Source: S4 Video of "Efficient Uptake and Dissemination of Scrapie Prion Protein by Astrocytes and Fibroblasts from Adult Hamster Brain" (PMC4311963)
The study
The authors add purified, fluorescently labelled scrapie prion protein (PrPres, from brains of hamsters infected with the 263K scrapie strain) to primary neuron-enriched and non-neuronal cultures from adult Syrian golden hamster brain, and follow by live confocal imaging how different brain cell types handle it.

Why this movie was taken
It looks at one primary neuron 3 days after PrPres was added to its culture (25 ng per dish, sonicated beforehand). Yellow is the fluorescence channel, PrPres covalently tagged with Alexa Fluor 647; grey is a DIC image of the neuron, superimposed to show the position of the cell and its neurite. Single panel: the neurite is the long grey strand, with the cell body at its lower end, lower left. White arrowheads were added by the authors: three along the upper neurite, one near the cell body. Rapid time-lapse, 120 frames, about 0.5 s apart; the printed clock runs from 0 to 59.5 s. Scale bar 5 µm.

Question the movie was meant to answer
What do the labelled PrPres particles in the neurite and cell body do over about one minute: do they stay in place or change position, and if so, where and in which direction?

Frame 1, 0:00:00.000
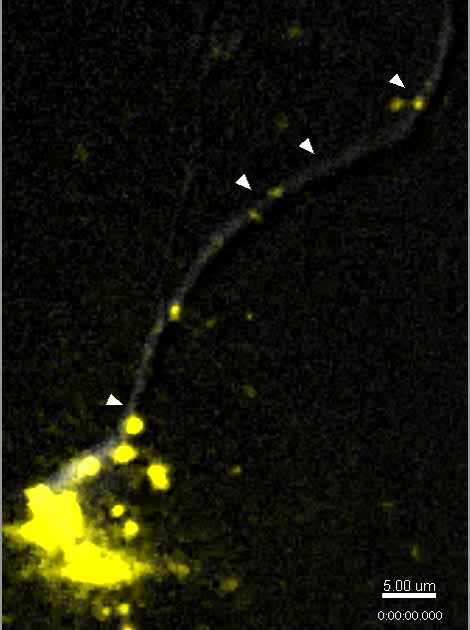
The subject is an adult hamster neuron that has lived for three days with scrapie prion aggregates. Neurons carry normal PrP on their surface, and in other work cultured cells bind PrPres and endocytose it, largely into late endosomes and lysosomes, where its protease resistance slows breakdown. The neurite is a thin process supplied along microtubules: kinesins generally haul vesicles outward along axons, dynein back toward the soma. The experiment asks whether PrPres particles ride this traffic or stay put. Because the Alexa 647 tag is covalently attached to the added material, it reports the inoculum and its labelled fragments, not PrP newly converted by the cell.

At time zero the PrPres is very unevenly distributed. The soma region holds a large, merged mass, its signal saturated so individual particles cannot be resolved, with several separate large deposits around it and at the neurite's base. Farther out, the neurite carries only small, dimmer, widely spaced puncta, probably single aggregates or vesicles containing them. This pattern would fit particles collecting in somatic lysosomes, but also aggregates stuck to the membrane or dish; overlay alone cannot prove internalisation. Nor can one frame show motion: directed runs along the neurite would point to motor transport, jitter in place to tethering or confined diffusion.

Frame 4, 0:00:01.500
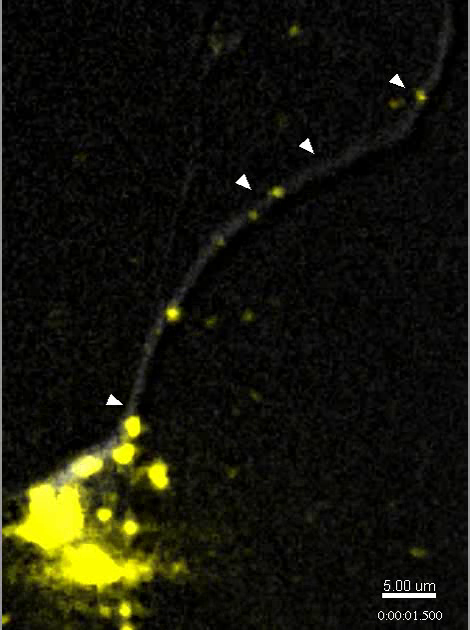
The PrPres particles in this neuron are not all fixed: within 1.5 s one moves through the soma region while its neighbours hold their places. A small particle beside the large mass advances toward it in three successive steps of about 0.3-0.6 µm, covering about 1.2 µm at roughly 0.8 µm/s, while the particle next to it barely shifts. A drifting cell or stage would carry both, so this one moves independently. Such a run without backward steps is within the range known for motor-driven endosomes and lysosomes, so it is probably vesicular cargo on microtubules, though diffusion over so short a track is not excluded. For this particle, attachment to the dish now looks unlikely.

In the neurite, the most distal marked particle shifts under 1 µm away from the soma, mostly in the last half second; this may begin an outward run. The other neurite puncta and large basal deposits show only small shifts, suggesting tethering or pausing. Changes in the saturated mass's outline cannot be resolved into particle movements.

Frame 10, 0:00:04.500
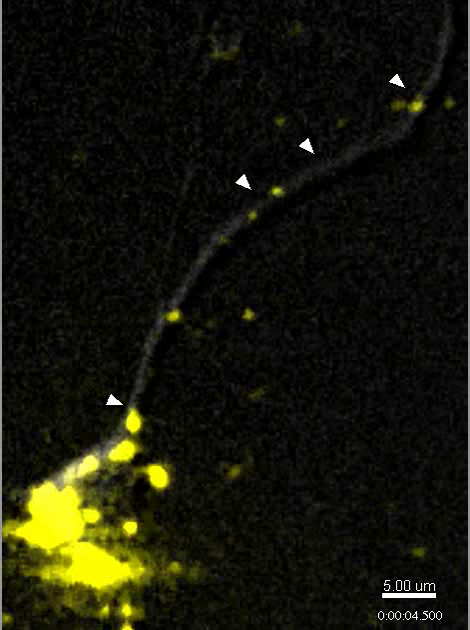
The neuron moves some PrPres cargo in both directions. The most distal marked particle goes on outward by just under 1 µm until 2 s, about 1.5 µm in all since the start, hesitates, then reverses and heads back along the neurite toward the soma, ending about 1 µm closer than it started this interval. The outward run was therefore real but short. The return is slow at first, then nears 1 µm/s. Such switching is familiar from endosomes and lysosomes carrying both kinesin and dynein, and probably reflects it here, though polarity and motors are unlabelled.

The small somatic particle keeps going toward the large mass at about half its earlier speed, and now touches its edge while its neighbour stays still. That suggests delivery to a perinuclear endolysosomal cluster, but touching is not fusion.

The deposit at the neurite's base stretches and advances about 0.5 µm toward the neurite, possibly starting to move outward. The mid-neurite puncta stay essentially in place, so paused or tethered cargo shares this neurite with mobile cargo.

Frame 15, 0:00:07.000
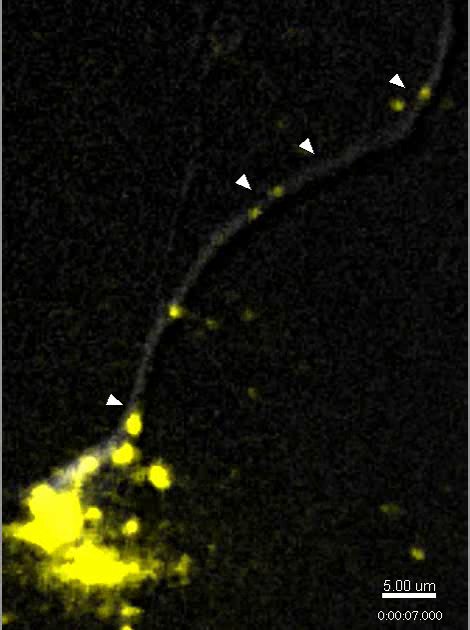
The neuron reverses the most distal marked PrPres particle again, this time sending it outward. The particle slips slightly farther toward the soma in the first half second, then travels about 2 µm out along the bend of the neurite in 2 s. It starts slowly, covers nearly 1 µm in its fastest half second, then slows, ending beyond its position at the last note. The particle beside it stays put, so drift cannot explain the run. Repeated turns along the same line fit vesicular cargo switching between opposing motors, probably kinesin and dynein.

The other deposits make little progress. The one at the neurite's base draws its tip back and rests slightly nearer the soma, so its earlier stretch did not start an outward run. A faint punctum lies nearly 3 µm out from that tip at 5 s and under 2 µm from it at 6.5 s, perhaps a small carrier coming in, but it is lost between sightings. The small somatic particle stalls beside the large mass and remains distinct, leaving delivery unproven; docking or a pause are both possible. The mid-neurite puncta shift by under half a micrometre, consistent with tethering.

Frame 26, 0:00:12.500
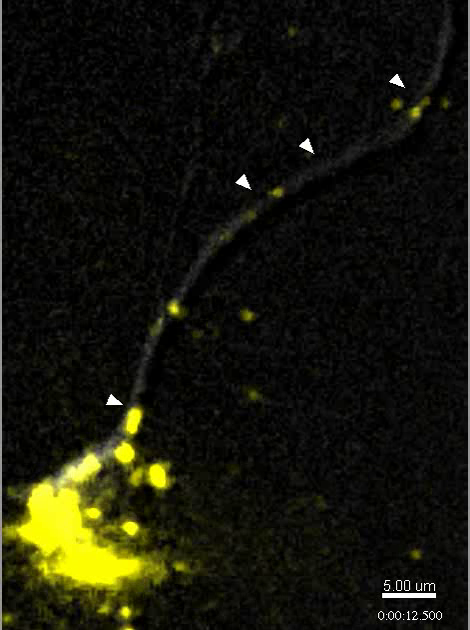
The neuron now carries the most distal marked PrPres particle on its longest run so far, about 4 µm toward the soma in 4.5 s, while the particle beside it stays put. It sets off at about 0.8 µm/s, speeds up to roughly 1.3 µm/s, pauses near 10 s and resumes. After 11.5 s it turns and regains about 2 µm outward within a second, ending some 2 µm closer to the soma than at the last note. A run this long that follows the neurite's bend makes free diffusion unlikely and strengthens the case for motor-driven vesicular cargo, although the motors and vesicle membrane remain unseen.

The deposit at the neurite's base extends about 0.5 µm outward while its rear stays in place. The shape now persists and looks two-lobed, so it may be two neighbouring particles, one edging forward. The small somatic particle remains stalled and distinct beside the large mass, and the mid-neurite puncta barely move.

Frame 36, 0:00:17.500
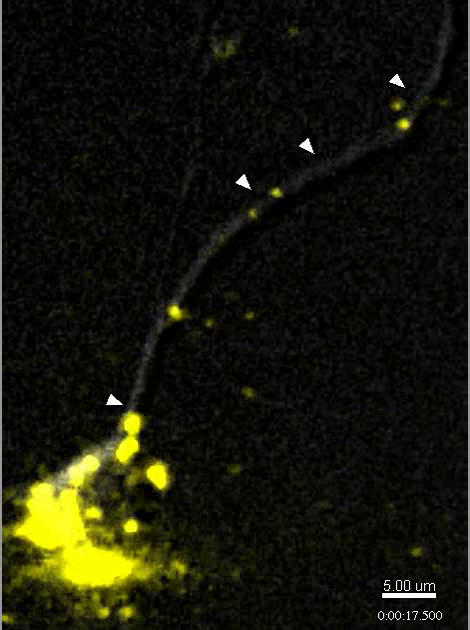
The neuron again shuttles the most distal marked PrPres particle along the same stretch of neurite. The particle first creeps about 1.5 µm outward until roughly 15 s, then turns and heads for the soma, slowly at first and at nearly 2 µm/s over the last second. It ends about 1.5 µm closer to the soma than at the last note, while its neighbour just off the neurite stays put. Slow starts followed by fast runs fit opposing motors competing on one vesicle, with dynein probably winning the inward phase.

At the neurite's base, the marked deposit pulls its tip back about 0.4 µm and rounds up by 16 s, so the outward edging I suggested has not continued. In the last second the deposit on its soma side stretches toward it until their signals touch. This could be early outward movement or contact between endolysosomes; fusion is not shown. In the soma, the deposit along the cell edge, separate at the start, forms a continuous arm with a lobe of the large mass by 17 s, probably docking or overlap of clustered vesicles. The mid-neurite puncta and the small somatic particle remain paused or tethered.

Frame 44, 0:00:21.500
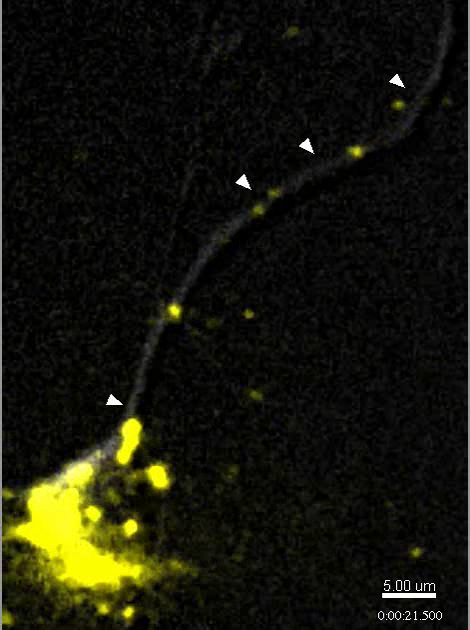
The neuron now makes its longest delivery toward the soma. The most distal marked PrPres particle barely moves at first, then travels about 5 µm inward without a visible reversal. Its pace is near 1.2 µm/s, rises to about 2.5 µm/s just before 20 s, and slows by 21.5 s. The particle it leaves behind stays put, so a dynein-led run remains the likeliest explanation, although the motor is unseen.

At the neurite's base, a lobe leaves the soma-side deposit and joins the outer one by 19 s, then partly returns until it bridges the two. I earlier read such shape changes as whole deposits stretching; a small third particle shuttling between two nearly stationary ones fits better. Its return argues against stable fusion, but brief endolysosomal contacts remain possible.

One mid-neurite punctum, until now apparently tethered, moves about 0.7 µm outward after 20 s, toward its neighbour, so it may only have been paused. The small somatic particle remains stalled.

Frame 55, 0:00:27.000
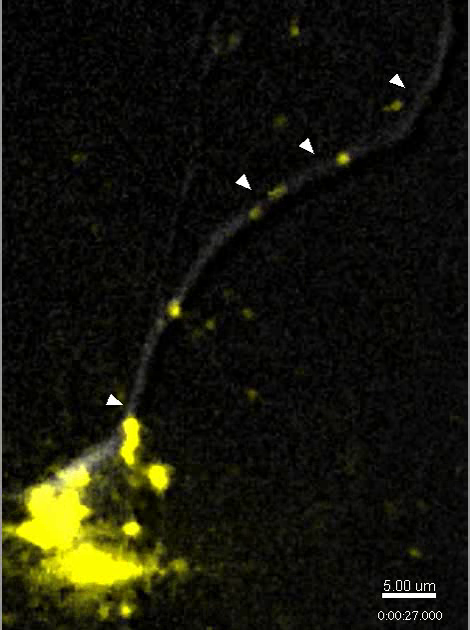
The neuron now brings the long-stalled small somatic particle into its main PrPres store. The particle leaves its pause soon after 21.5 s, touches the large mass by 22.5 s and can no longer be told apart from it by 23.5 s, while its neighbour stays put. This is probably delivery to a perinuclear endolysosomal cluster, but saturated signal hides whether the two fuse, dock or merely overlap.

The most distal marked particle nearly stops until about 25 s, then creeps roughly 1 µm toward the soma at about 0.5 µm/s, so its net progress remains inward. In mid-neurite, the punctum that had started outward comes close to its neighbour at 22.5 s, then turns and slips about 1 µm back toward the soma. It was therefore paused, not tethered, and its approach did not produce lasting contact.

At the neurite's base, the middle particle joins the outer deposit, leaving a gap by 23.5 s, then bridges the pair again from 24 s. This supports a third particle shuttling between two nearly fixed ones.

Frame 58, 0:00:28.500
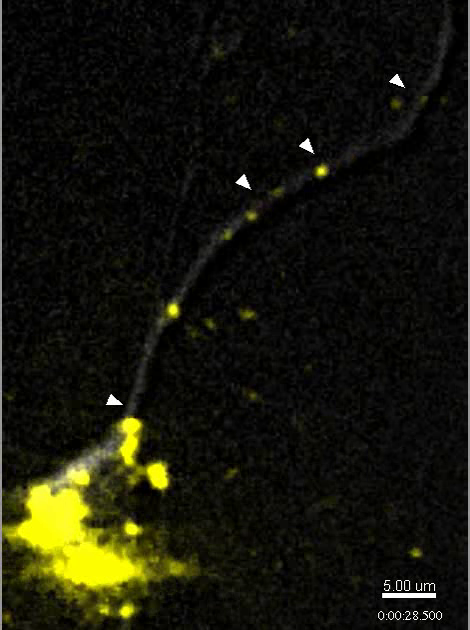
The neuron resumes fast transport toward the soma after the slow creep of the last few seconds. The most distal marked PrPres particle starts at about 1 µm/s and then runs at close to 2 µm/s, covering some 2.4 µm along the neurite while the particle it left behind stays put. A creep that gives way to a run on the same line again suggests a vesicle whose inward motor, probably dynein, temporarily gains the upper hand. It closes on the mid-neurite pair, whose outer member stays in place while the inner one slips up to about 0.8 µm toward the soma and then settles back a little, so cargo at different points on this neurite is not moving in step.

A faint punctum brightens in the last half second about 3 µm on the soma side of that pair. A faint signal has flickered near this spot since the first seconds, for instance at 4 and 23 s, so it is probably a resident, stationary particle moving in and out of focus and not a newcomer.

At the neurite's base, a waist forms between the outer deposit and the middle particle, consistent with the latter edging back toward the soma-side deposit.

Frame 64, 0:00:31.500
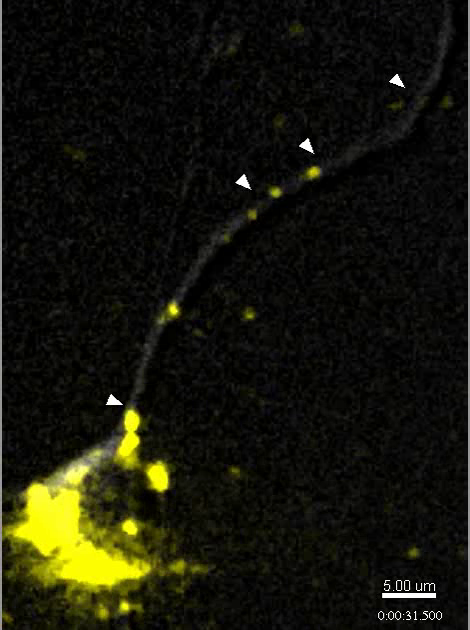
The neuron stops its fast inward delivery, and the most distal marked PrPres particle returns to slow, hesitant movement. It barely moves until 29.5 s, creeps inward to about 1 µm from its starting point by 31 s, then seems to slip back a few tenths of a micrometre. The mid-neurite pair ahead stays in place, so neither drift nor neurite movement explains this. The slowdown fits a vesicle whose inward motor, probably dynein, has lost its advantage, though crowding near other cargo is possible. The faint punctum beyond the pair comes and goes without a trackable shift, so it gives no evidence of transport.

At the neurite's base, the middle particle draws back against the soma-side deposit, narrowing its link to the outer one around 30 s. The outer deposit then stretches about 0.5 µm outward in the last half second, but its earlier stretches did not last. Beside the large mass, one somatic deposit becomes dimmer and more elongated along the cell edge, perhaps through vesicles spreading or leaving focus.

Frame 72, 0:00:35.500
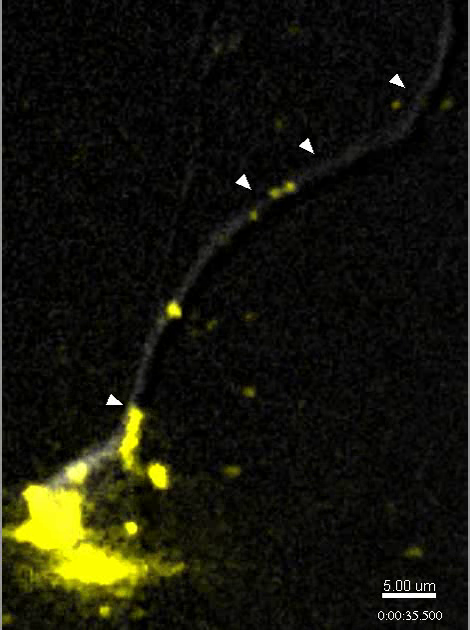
The neuron brings its most distal marked PrPres particle inward again, closing on cargo ahead of it. The particle creeps about 1 µm toward the soma until 33 s, slips back slightly, hesitates until 34 s, then covers about 2 µm by 35.5 s at roughly 1.2-1.5 µm/s. The mid-neurite pair stays in place, so this run is the particle's own and again probably dynein-led. It ends just over 1 µm from the pair's outer member. It runs fastest while closing that gap, which weakens the crowding I suggested, though contact has not yet been tested.

At the neurite's base, the outer deposit's tip withdraws about half a micrometre by 33 s, then extends outward again by 35.5 s. The waist fills in and the deposits form a continuous, knobbly column along the neurite's entrance, suggesting shuttling particles redistributing between them without a net departure. The somatic deposit that had dimmed and lengthened is compact again, so a temporary focus change or local rearrangement fits better than lasting dispersal.

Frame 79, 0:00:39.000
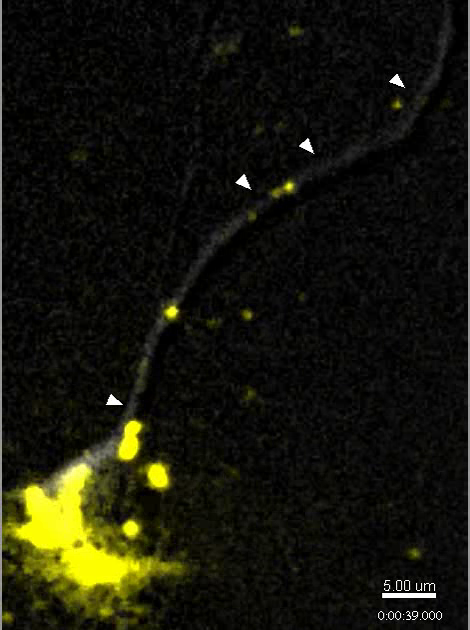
The neuron brings its most distal marked PrPres cargo onto a stationary mid-neurite particle, then backs it away. The cargo covers the last micrometre or so within half a second, overlaps the dimmer particle until about 37 s, then slips some 1.4 µm back outward by 38.5 s and rests there. The brighter signal emerges on the side it came from and the dim one is still in its old place, so this was contact followed by retreat, not passing or lasting fusion; an exchange of material cannot be excluded.

At the neurite's base, the knobbly column reaches its farthest outward point at 36-37 s, then shortens to two lobes, its tip withdrawing about 1.2 µm. As it does so, a faint particle leaves that tip and moves outward: clear of the column by 37 s, well above background at 38 s and nearly 4 µm beyond the tip's farthest point by 39 s. It is probably a small kinesin-driven carrier; in other work, kinesin-1 carries endosomes with misfolded mutant PrP outward in axons (PMC8694590).

In the soma, the deposit along the cell edge stretches and touches the large mass again from about 37 s, forming an arm toward the neurite. The store keeps rearranging, probably as clustered endolysosomes, though saturation hides individual vesicles.

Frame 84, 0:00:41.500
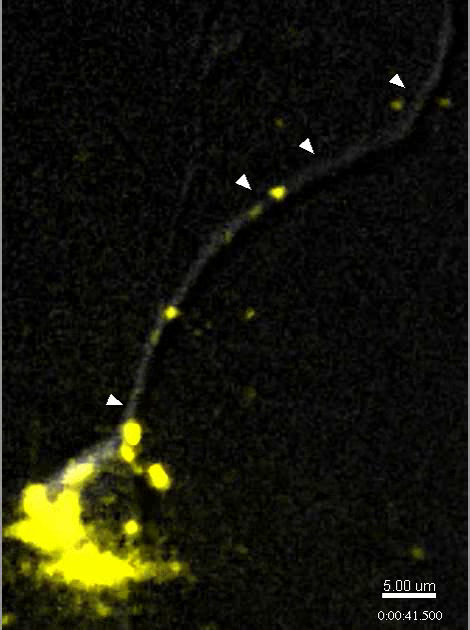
The neuron sends the small PrPres carrier that left the deposit at the neurite's base farther out, then turns it back. The faint particle runs outward at about 2.5 µm/s and by 40.5 s lies about 2 µm short of the stationary bright punctum, some 7-8 µm from the deposit's tip. It then reverses and regains about 1 µm toward the soma by 41.5 s. Outward transport from the neurite's base therefore occurs, probably kinesin-driven, but this run is not sustained; the signal is weak, so its identity through the turn is likely, not certain.

In mid-neurite, the brighter of the two cargoes that met earlier rests until 41 s, then moves about 1 µm toward the soma within half a second and overlaps its dimmer neighbour. The fainter puncta ahead barely shift, so this is another independent, probably dynein-led step after a pause.

At the neurite's base, the larger lobe now sits on the outer side and the smaller on the soma side, the reverse of before. Particles passing each other would explain this, but saturation hides the exchange. Along the cell edge, the arm narrows to a waist from about 39.5 s until the elongated deposit is barely joined to the large mass, which favours temporary docking or overlap over stable fusion.

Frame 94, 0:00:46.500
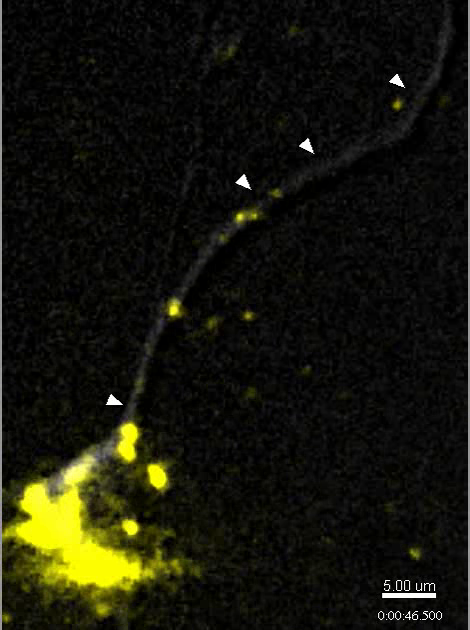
The neuron moves its brighter mid-neurite PrPres cargo past two dimmer ones toward the soma, leaving both behind. The particle steps about 1.6 µm inward by 42.5 s, uncovering the neighbour it had overlapped, slips back about 1.3 µm by 43.5 s, then returns inward. By 45-45.5 s it overlaps the second dim punctum, and at 46.5 s it lies just beyond it, a net gain of about 4 µm. The dim puncta hardly shift, so these meetings look like passing or transient endolysosomal contact, though identities are uncertain during overlap. Bidirectional, probably dynein-biased transport remains the best explanation.

The faint outward carrier goes on returning: it is glimpsed at intermediate points at 43 and 44 s and has come about 4.5 µm closer to the soma by 46.5 s, at roughly 1 µm/s. If it is one particle throughout, it has undone most of its outward trip, so export from the neurite's base was attempted but not sustained.

At the neurite's base, signal redistributes from the outer lobe into the soma-side one until they are similar, consistent with a particle shuttling back. The edge deposit separates from the large mass at 42-44.5 s, then touches it intermittently.

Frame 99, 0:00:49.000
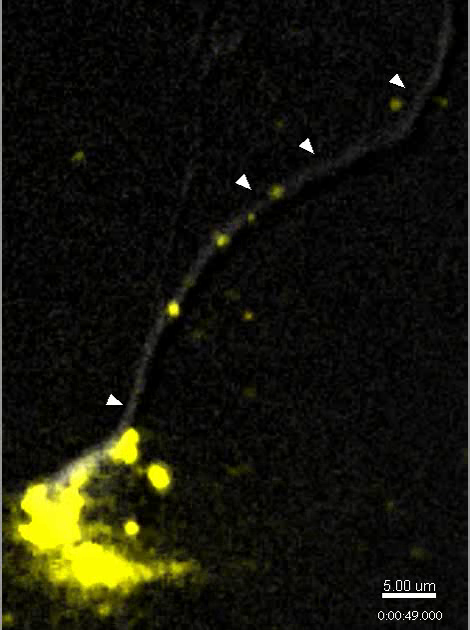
The neuron continues the inward transit of its brighter mid-neurite PrPres cargo. After leaving the second dim punctum, the particle creeps about 1.5 µm toward the soma at just under 1 µm/s until 48.5 s, then covers another 1.1 µm in half a second. It ends at the position of the next faint punctum, where the two can no longer be told apart; overlap, passing or brief endolysosomal contact are all possible. The dim punctum left behind and the bright one farther down the neurite stay put. A creep ending in a fast step again fits probable dynein-led transport.

At the neurite's base, the two lobes draw together by 48 s, then a bulge appears on the soma-facing side at 49 s. A particle may be starting inward, but none has separated. The faint carrier brightens near the same spot at 47 s, then fades without a trackable shift, so whether it re-enters the base deposit cannot be told and no new outward run is seen. Along the cell edge, the elongated deposit shortens toward the large mass and touches it again, fitting reversible docking.

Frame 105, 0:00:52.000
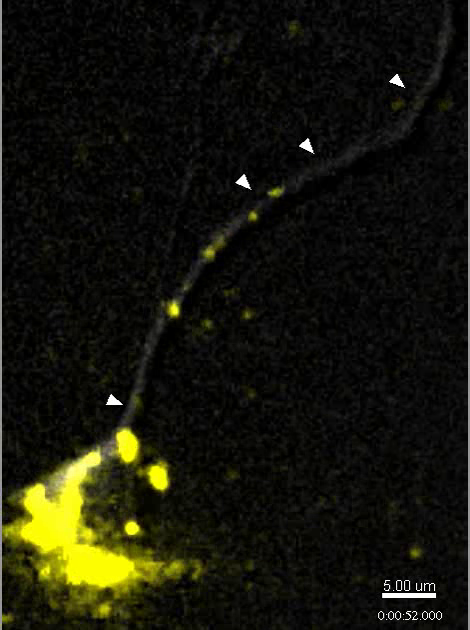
The neuron now carries a PrPres particle out of the deposit at the neurite's base and into the soma, the clearest handoff there so far. The bulge I noted stretches toward the soma by 50.5 s, becomes a distinct particle by 51 s and clears the deposit by 51.5 s. By 52 s it meets the elongated edge deposit, having covered roughly 2 µm along the cell edge, mostly at 1-2 µm/s. The deposit left behind is now a single compact body and the nearby somatic deposits hold still, so one member of the clustered pair probably left on a dynein-led vesicle. The particle now forms the outer tip of a continuous arm to the large mass, which suggests delivery to the endolysosomal store, though docking and fusion look alike here.

In mid-neurite, the advancing cargo steps about 1.2 µm inward in the first half second, then nearly stalls. The bright punctum ahead stays put, so this pause occurs before any contact.

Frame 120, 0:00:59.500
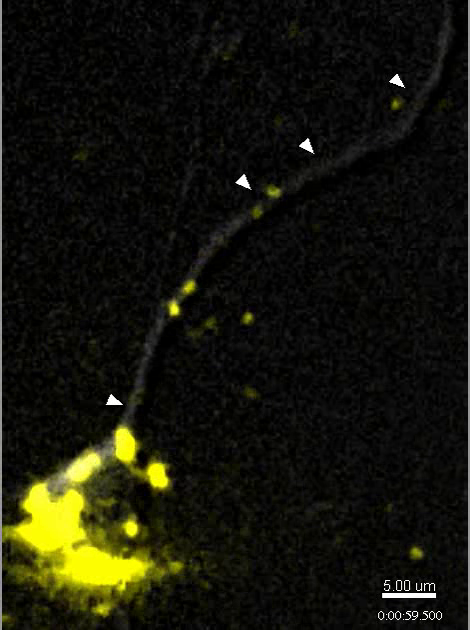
The neuron ends the minute still carrying PrPres toward the soma. The advancing mid-neurite cargo lingers until about 57 s, then moves roughly 3 µm inward, mostly at 1-1.5 µm/s with a last step near 2.5 µm/s. It is still moving when the record ends, about 2.4 µm short of the stationary bright punctum, so whether it stops there or passes is unknown. The two particles left farther out hardly shift. The dim punctum beside the cargo is no longer resolved after 57 s, so it may have faded, left focus or travelled along. If identity survived each overlap, one particle has covered about 28 µm net inward, with reversals, as expected for probable dynein-biased transport of an endolysosomal vesicle.

In the soma, the arm breaks by 54.5 s: its inner part stays as a lobe on the large mass, while the edge deposit remains separate. The particle from the neurite's base therefore reached the edge deposit, but its delivery to the main store, which I suggested, is not supported. The base deposit stays compact, with no visible return.

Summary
Three days after exposure, this neuron holds most of its PrPres in a large somatic store and moves some smaller particles along its neurite, probably inside endolysosomal vesicles on microtubules. From 0 to 17 s, the most distal marked particle shuttles back and forth over about 4 µm, with turns near 2, 5, 7, 11.5 and 15 s. Inward transport then prevails: about 5 µm in 17.5-21.5 s, creeping, and another fast run at 27-28.5 s. It meets a stationary mid-neurite particle at 36-37 s, backs off about 1.4 µm, then passes dimmer particles at 41-49 s and is still advancing at 59.5 s, 2.4 µm short of a stationary bright punctum. Peak speeds reach about 2.5-3 µm/s, within the 0.5-4 µm/s reported for axonal vesicles carrying mutant PrP (PMC8694590); no motor is labelled here. A fainter particle leaves the deposit at the neurite's base near 37 s, runs outward 7-8 µm by 40.5 s, then returns most of the way. In the soma, a small particle joins the large mass by 23.5 s, a cell-edge deposit repeatedly touches and leaves it, and one particle moves from the neurite's base to that deposit by 52 s. Other deposits barely move.

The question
Some PrPres particles change position while others stay in place. Neurite movement is bidirectional but biased toward the soma for the main traveller. It is followed about 11 µm inward by 28.5 s; if identity survived later overlaps, the net journey is roughly 28 µm. The 7, 12.5, 21.5, 28.5, 46.5 and 59.5 s frames show this best. Near the soma, movements are short and often reversible (23.5, 41.5, 52 s). Outward transport from the neurite's base occurs once (39-41.5 s) but is not sustained. The movie clearly answers whether and where particles move, but direction only partly: one neuron, one minute, one main traveller. It does not identify vesicles, motors or infectious PrP, nor whether the neurite is an axon; in dendrites, with mixed microtubule polarity, dynein can carry late endosomes both ways (PMC10035078).

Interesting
1. Inward cargo alternates between creeping and fast runs, with reversals. Opposing motors could compete on one vesicle; purified dynein and kinesin on vesicles reproduce runs, pauses and reversals (PMC10662051). The behaviour is clear, the mechanism moderately likely. In another movie of the same study, PrPres particles move with LysoTracker in a neuron's neurites, supporting acidic vesicles. Test: track many particles with and without dynein inhibition or nocodazole.

2. Moving cargo overlaps other particles yet separates, retreating after contact at 36-38 s and passing at 42-46 s. It may use another microtubule or make brief contacts that exchange material. Separation is fairly sure; exchange is unknown. Test: two PrPres batches with different dyes, plus super-resolution imaging.

3. A bright punctum about 12 µm up the neurite stays put all minute, deposits at the neurite's base shuffle locally, and the outward carrier turns back about 2 µm before reaching the punctum. These could be pause sites, such as microtubule ends, or a sorting zone at the neurite's entrance. Immobility is clear; cause is speculative. Test: longer imaging with microtubule and axon-initial-segment markers, plus surface trypsin or a quencher to check internalisation.

